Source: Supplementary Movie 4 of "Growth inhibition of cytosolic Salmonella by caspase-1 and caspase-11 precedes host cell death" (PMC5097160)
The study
The authors infect mouse macrophages and fibroblasts with Salmonella Typhimurium and follow bacterial load and host cell death in single cells, testing what caspase-1 and caspase-11 do. They often use a sifA mutant (ΔsifA), whose vacuole membrane is unstable, so that many bacteria are released into the host cytosol.

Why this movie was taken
It is one of a set comparing host genotypes and bacterial strains. Here immortalised bone-marrow-derived mouse macrophages lacking both caspase-1 and caspase-11 (Casp1/11-/-) are infected with GFP-expressing ΔsifA Salmonella (green). Propidium iodide in the medium (red) cannot cross an intact plasma membrane; it labels nuclei of cells whose membrane has become permeable. Grey appears to be transmitted light. The medium contains gentamicin. Single panel, confocal, 40x objective, one image every 15 min; the printed clock, in hours after bacterial uptake, runs from 02:00 to 12:00. No scale bar is visible in the frames supplied.

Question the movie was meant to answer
In macrophages without these two caspases, does the bacterial load of individual cells change over time, do cells become propidium iodide-positive, and how are the two related in time?

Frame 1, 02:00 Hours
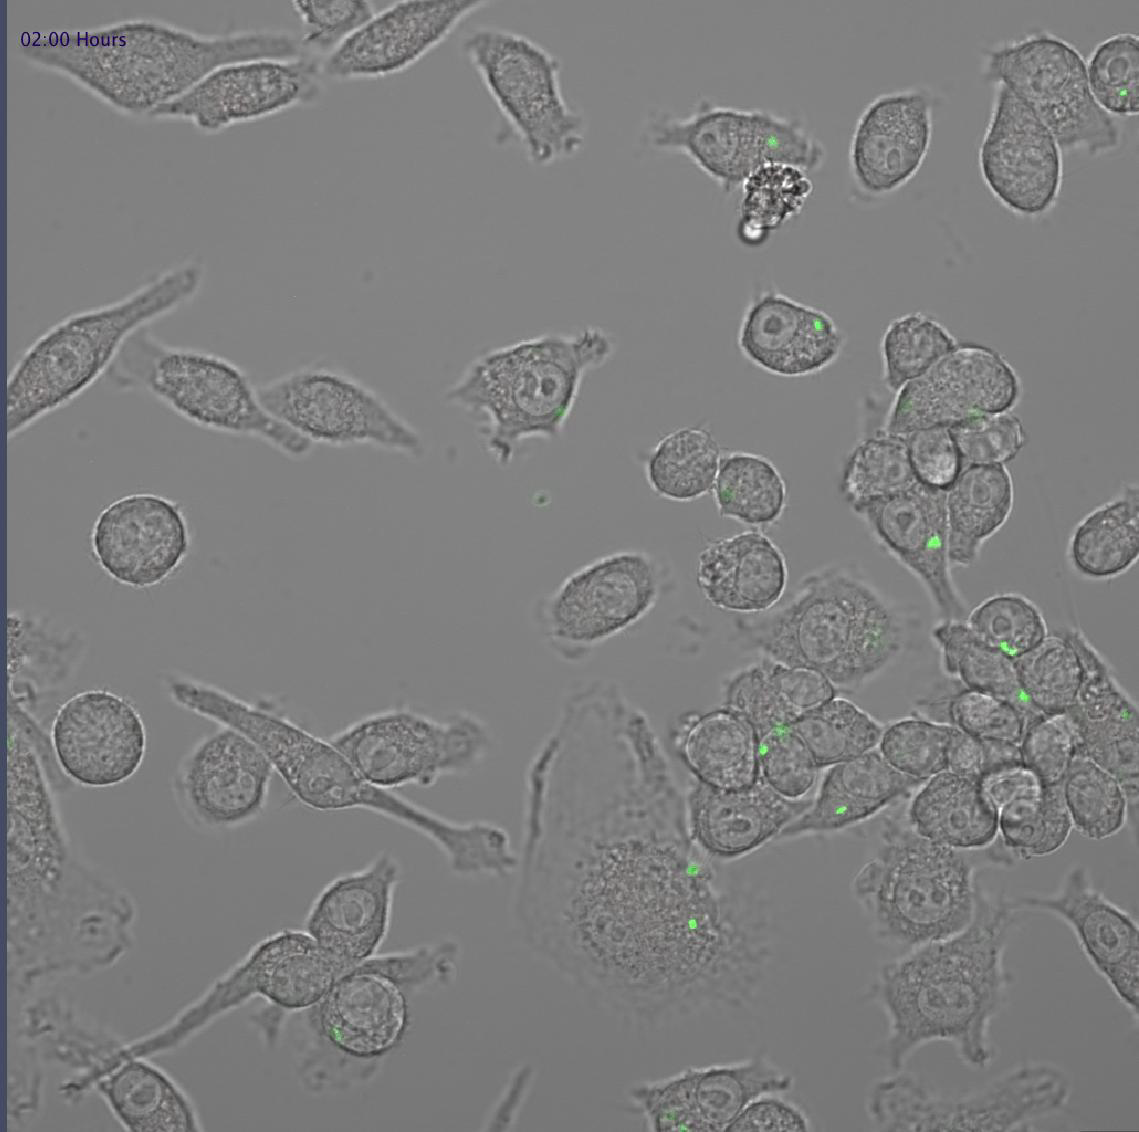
These are mouse macrophages, phagocytes that take up Salmonella into a membrane-bound vacuole. Wild-type bacteria use the secreted effector SifA to keep that vacuole intact; ΔsifA bacteria often lose it and enter the cytosol. In macrophages with a full set of caspases, other work shows that cytosolic LPS activates caspase-11, while flagellin and secretion-system proteins activate caspase-1 through NAIP/NLRC4. Either protease can cleave gasdermin D, which perforates the plasma membrane and ends the bacterium's replicative niche by pyroptosis. With both proteases missing, the experiment asks whether bacteria multiply in individual cells, and whether those cells still die by some other route. Gentamicin kills most extracellular bacteria, so a rising GFP signal should mainly report growth inside cells.

At two hours, the infection is light and uneven. Many macrophages carry no detectable GFP, and most infected ones hold one or a few small foci, as in the large, thinly spread cell with two. GFP cannot tell vacuolar from cytosolic bacteria here. No nucleus shows propidium iodide, and most cells have smooth outlines and clear nuclei, so their membranes are still intact. One shrunken, granular body beside an infected macrophage is probably a dead cell or its remains, though it too lacks propidium iodide signal.

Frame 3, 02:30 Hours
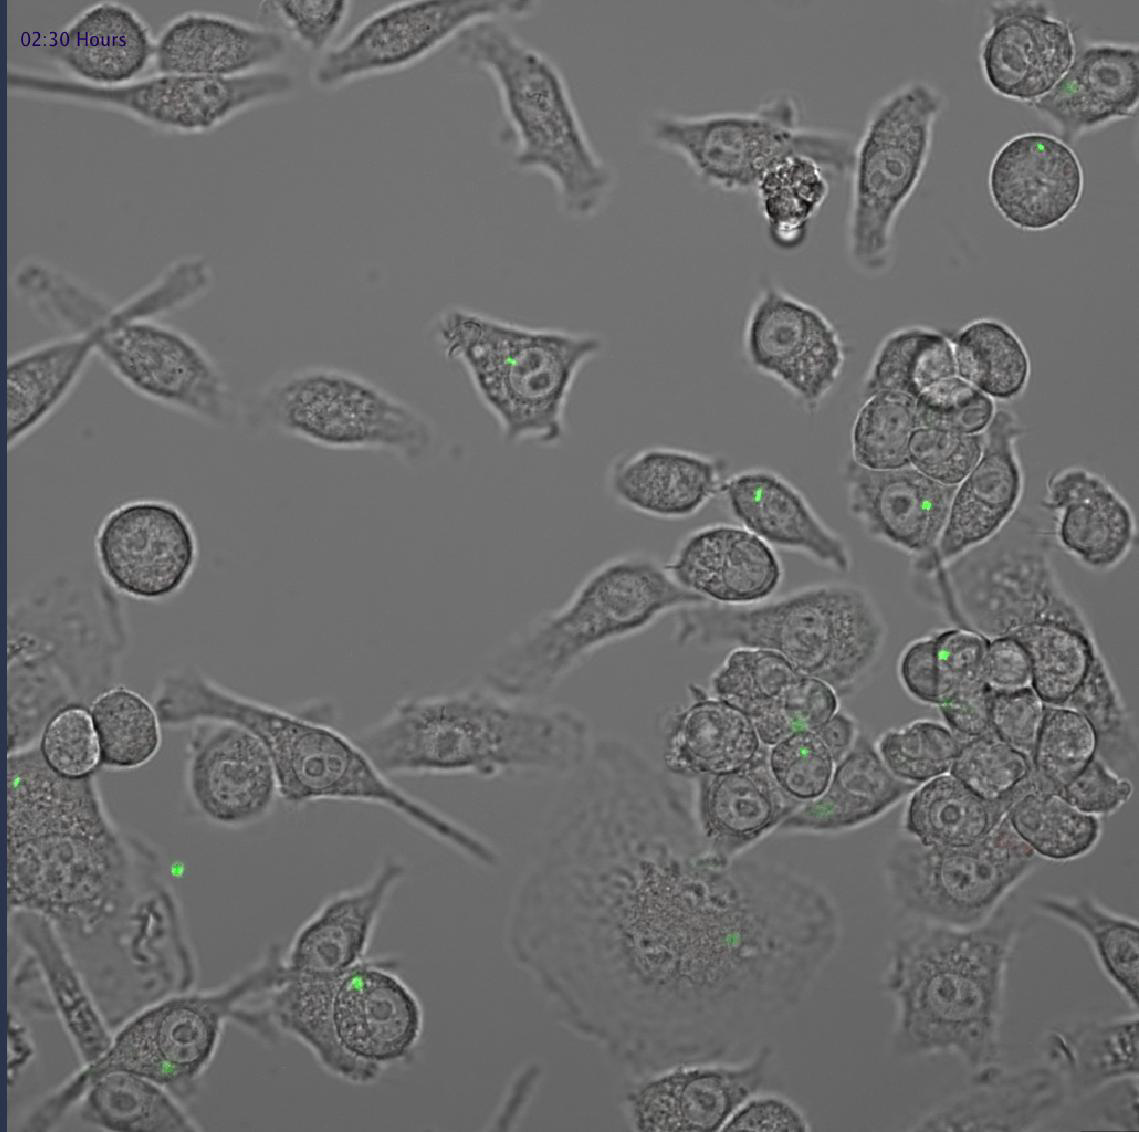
The macrophages are still behaving as healthy, motile and dividing cells, with no sign yet that infection is overwhelming them. Next to the large spread cell at the field's edge, one rounded, uninfected-looking macrophage is replaced by two smaller cells pressed together, almost certainly daughters of a division completed after 02:15. A large cell in the upper cluster rounds up and then gives way to smaller cells, probably another division. Division matters for bacterial load because daughters share whatever bacteria the parent carried.

Bacterial load shows no clear rise. Most infected cells still hold one or two compact foci, and several foci fade and return, or are lost, as bacteria shift through the thin confocal plane. A missing focus is therefore not evidence of killing, nor a brighter one of growth. A few GFP spots lie outside any visible cell.

Propidium iodide appears only as faint, passing specks at cell edges, probably debris. No nucleus is labelled, so there is no detectable lysis.

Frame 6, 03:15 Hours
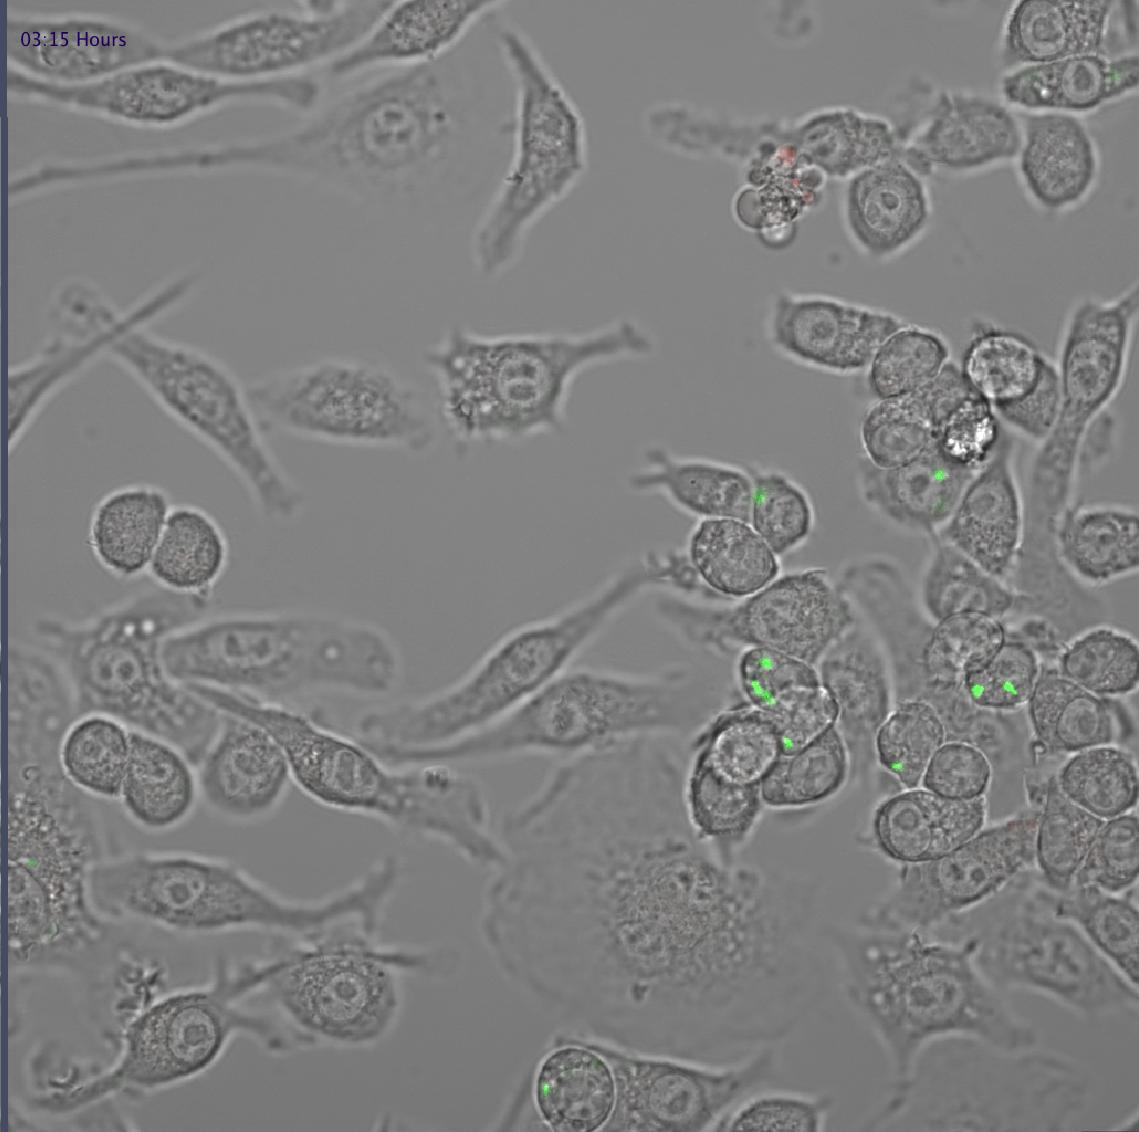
The macrophages are still dividing while a few cells die, and bacterial load may be starting to rise in some hosts. The isolated round cell was in mitosis: it splits by 03:00 into two blebbing daughters that have smoothed by 03:15. The round infected cell had already divided by 02:45, with GFP near the contact between its daughters, so division can partition the bacteria.

In the crowded clusters, two or three macrophages now hold several bright foci. This could be early replication, but GFP was weak almost everywhere at 03:00, so focus remains an alternative.

In the upper cluster, one cell collapses by 03:00 into a blebbed, granular body without visible GFP or propidium iodide. This resembles apoptosis with the membrane still sealed. The older granular remnant, unlabelled before, now shows patchy propidium iodide, probably late leakage from an already dead cell. Neither death can be tied to bacterial load, and the heavily infected cells remain intact.

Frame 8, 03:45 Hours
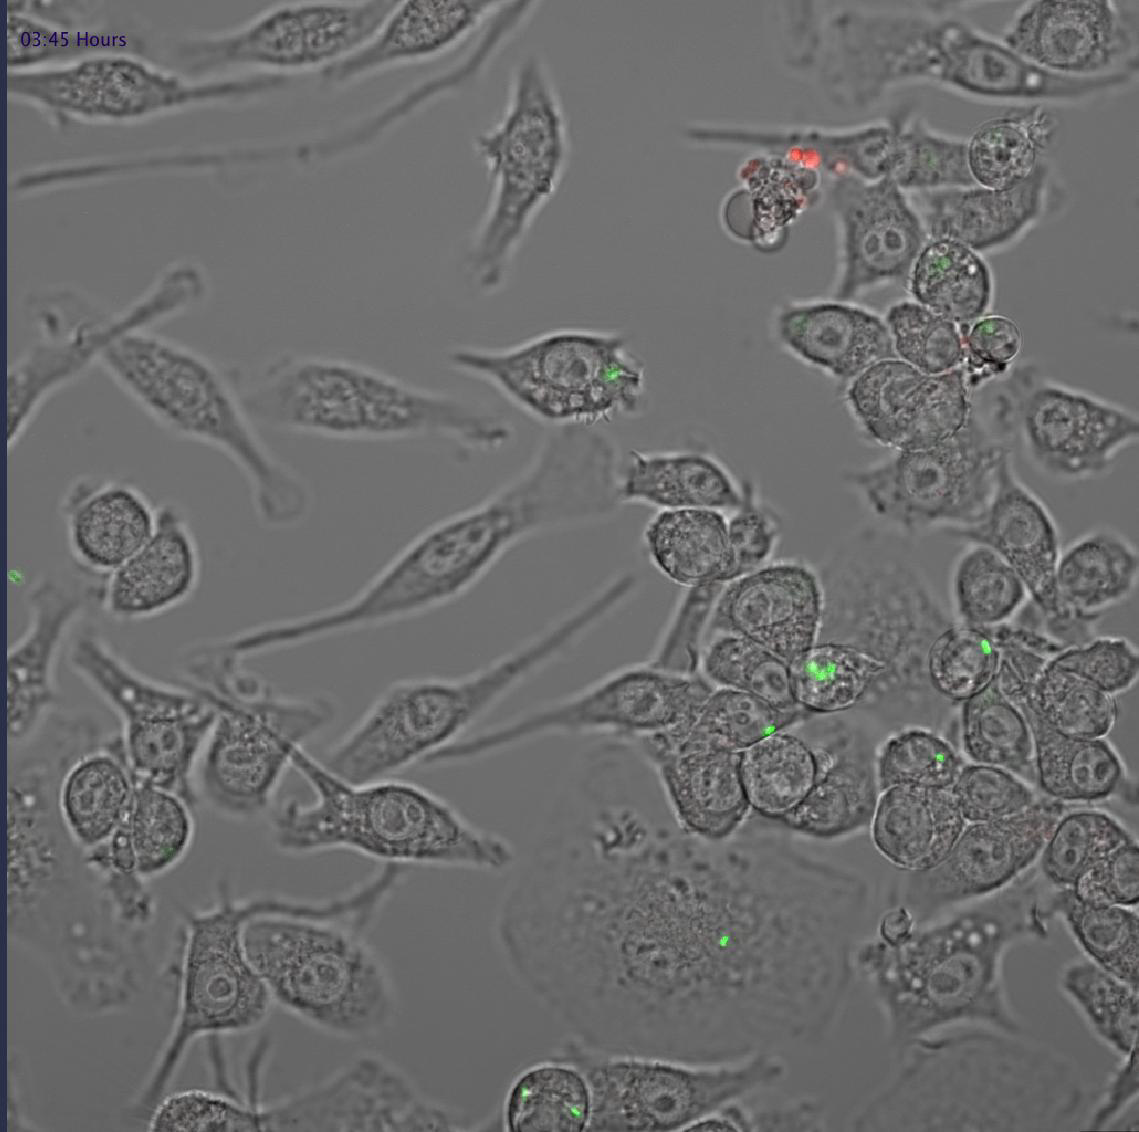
Bacteria persist in intact macrophages, and one host may be carrying a growing load, while the cells now taking up propidium iodide are those already dead. In the central cluster, a vacuole-filled macrophage holds a dense GFP clump. It is probably the multi-focus cell of 03:15, but because GFP there was faint at 03:30, growth cannot be separated from bacteria moving back into focus. Its nucleus excludes propidium iodide.

The older remnant breaks further into rounded bodies, and its propidium iodide sharpens into bright globules. This fits fragmented apoptotic chromatin exposed as membranes fail late (secondary necrosis). The cell that collapsed by 03:00 shrinks to fragments with a weak propidium iodide speck alongside. A GFP focus sits on it at 03:30, so my earlier "without visible GFP" no longer rules out infection.

An isolated macrophage, ruffling by 03:30, shows GFP beside its ruffled edge at 03:45. That could be fresh uptake or bacteria previously out of plane.

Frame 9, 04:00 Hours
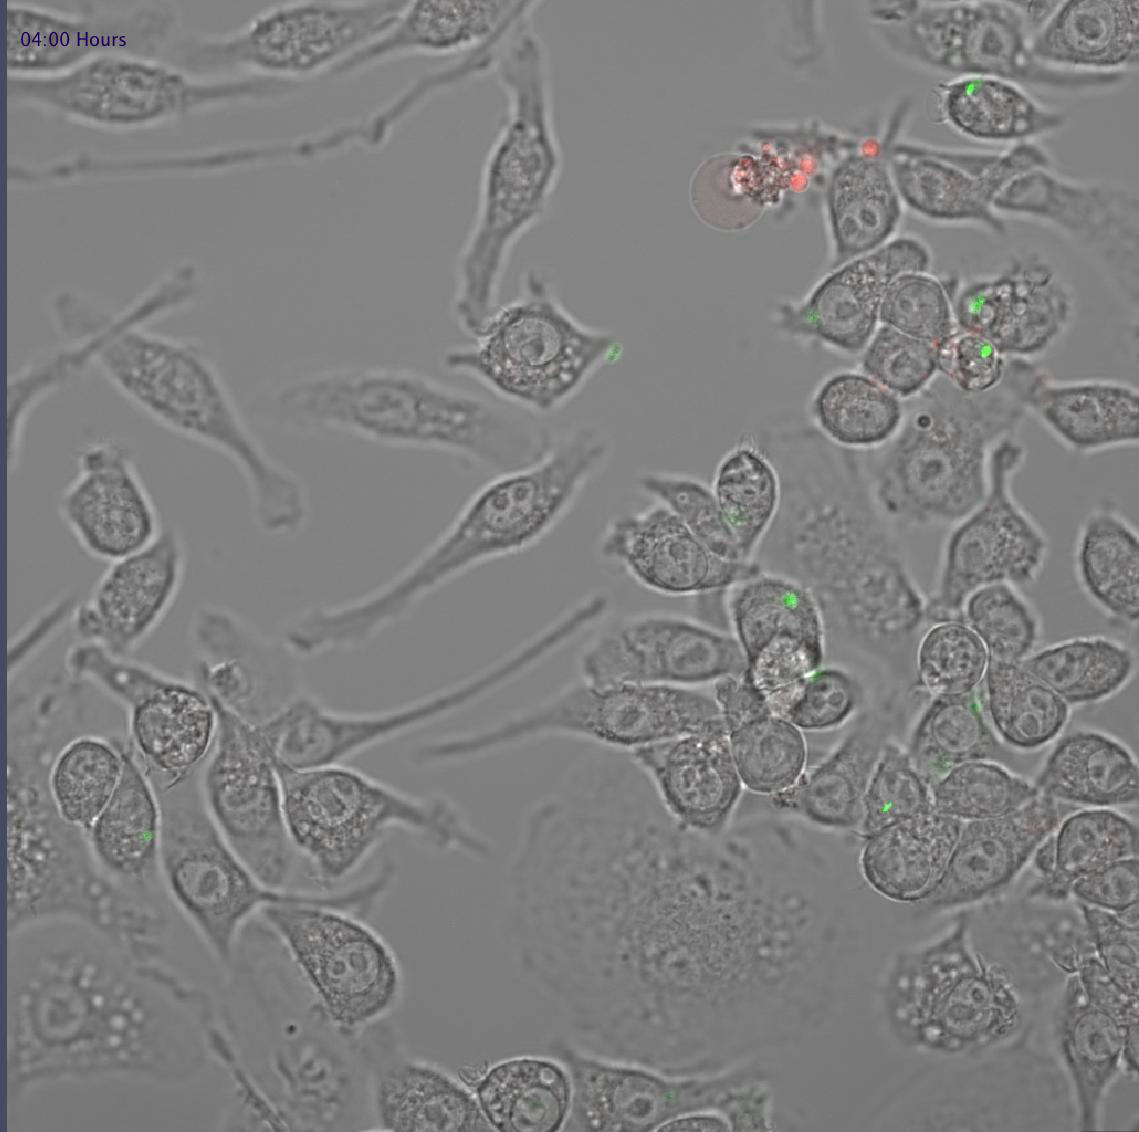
The most heavily infected macrophage in the central cluster has probably climbed over its neighbours rather than died. Where the GFP-dense, vacuole-filled host lay, a bright, granular body now overlies adjacent cells and keeps GFP at its edge without propidium iodide. Bright, out-of-plane cells already sat on this cluster between 03:00 and 03:30, so brightness here reports height above the focal plane, not collapse. GFP in neighbouring macrophages could be their own bacteria newly in focus. Overall load shows no clear rise, and the large spread cell's focus is no longer visible.

The oldest remnant swells one membrane bleb into a balloon with a faint, diffuse propidium iodide signal, consistent with secondary necrosis. In the upper cluster, a ruffled, vacuolated, GFP-positive macrophage now abuts the GFP-bearing dead body. It may be starting efferocytosis (engulfing a dead cell), which could transfer bacteria, but no engulfment is visible.

The isolated macrophage has pulled back while its GFP stays almost in place, now at or beyond the tip of a projection. This weakens my suggestion of fresh uptake.

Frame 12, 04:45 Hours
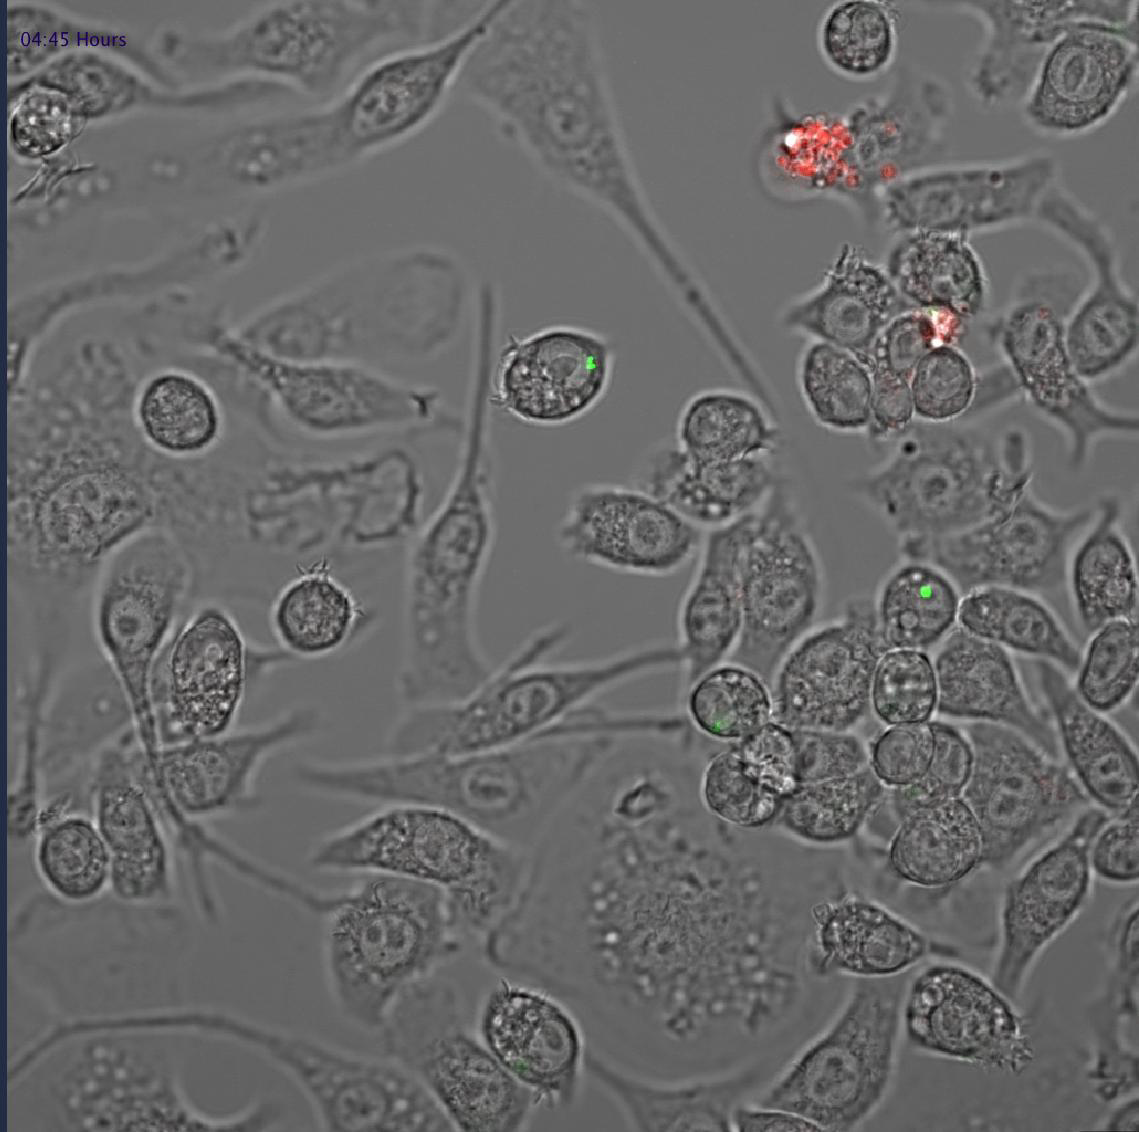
The upper cluster's dead, GFP-bearing cell now loses its membrane barrier. Its weak propidium iodide signal spreads through part of the body by 04:15, becomes bright by 04:30, then sits in a smaller, compact remnant. Permeabilisation thus follows the collapse seen by 03:00 by more than an hour, supporting apoptosis with secondary necrosis rather than primary lysis. The ruffled neighbour stays pressed against it, so efferocytosis remains possible but unshown. The older remnant's globules also brighten, while its balloon fades by 04:45.

In the central cluster, the loaded host is probably alive: by 04:30 a round, vacuolated macrophage there carries the GFP clumps and excludes propidium iodide. The large round cell touching it, without a visible nucleus at 04:30, gives way by 04:45 to a smaller round cell beside a bright, blebbing body, probably a division in progress rather than a death.

Other live hosts with compact GFP clumps also remain unlabelled, and total load shows no sustained rise. The isolated macrophage shows two GFP foci inside its outline at 04:30 and one clump near its nucleus at 04:45. Uptake is therefore plausible again, as is retraction of a projection already carrying bacteria.

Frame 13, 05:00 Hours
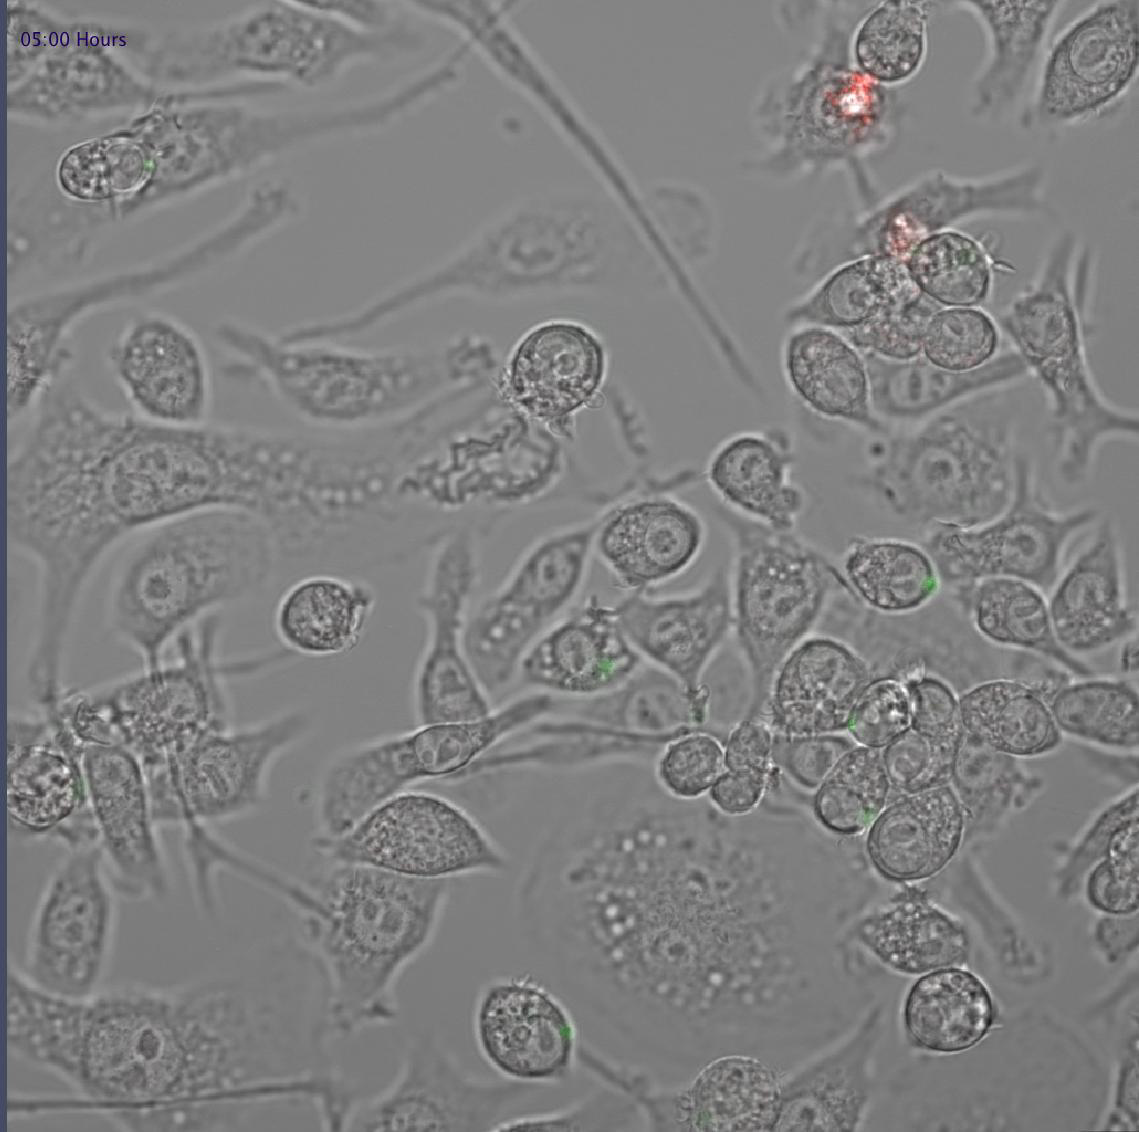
The infected macrophages continue to exclude propidium iodide, and the two labelled corpses probably dim because the focal plane has shifted, not because they are being cleared. Propidium iodide falls to about a fifth of its 04:45 area just as bright GFP drops to its lowest in the movie so far, a shared dip that no single biological process explains. The upper cluster's remnant now lies on the other side of its once-ruffled neighbour, against an elongated cell, so it was displaced rather than fully engulfed. That neighbour has smoothed and shows faint GFP, but it carried GFP at 04:00, so transfer of bacteria from the corpse remains unproven. The oldest remnant lies over a spread, granular cell, which leaves efferocytosis possible.

GFP foci appear in several hosts, including a spread macrophage in mid-field, but they are small and faint. The isolated macrophage's clump is not visible. Shifting focus explains this better than growth or killing.

Proliferation goes on. In the central cluster, the cell blebbing at 04:45 has become small, round cells, probably daughters. Near the lower edge, two macrophages, one with faint GFP, round up or lose their visible nucleus without propidium iodide, probably entering mitosis.

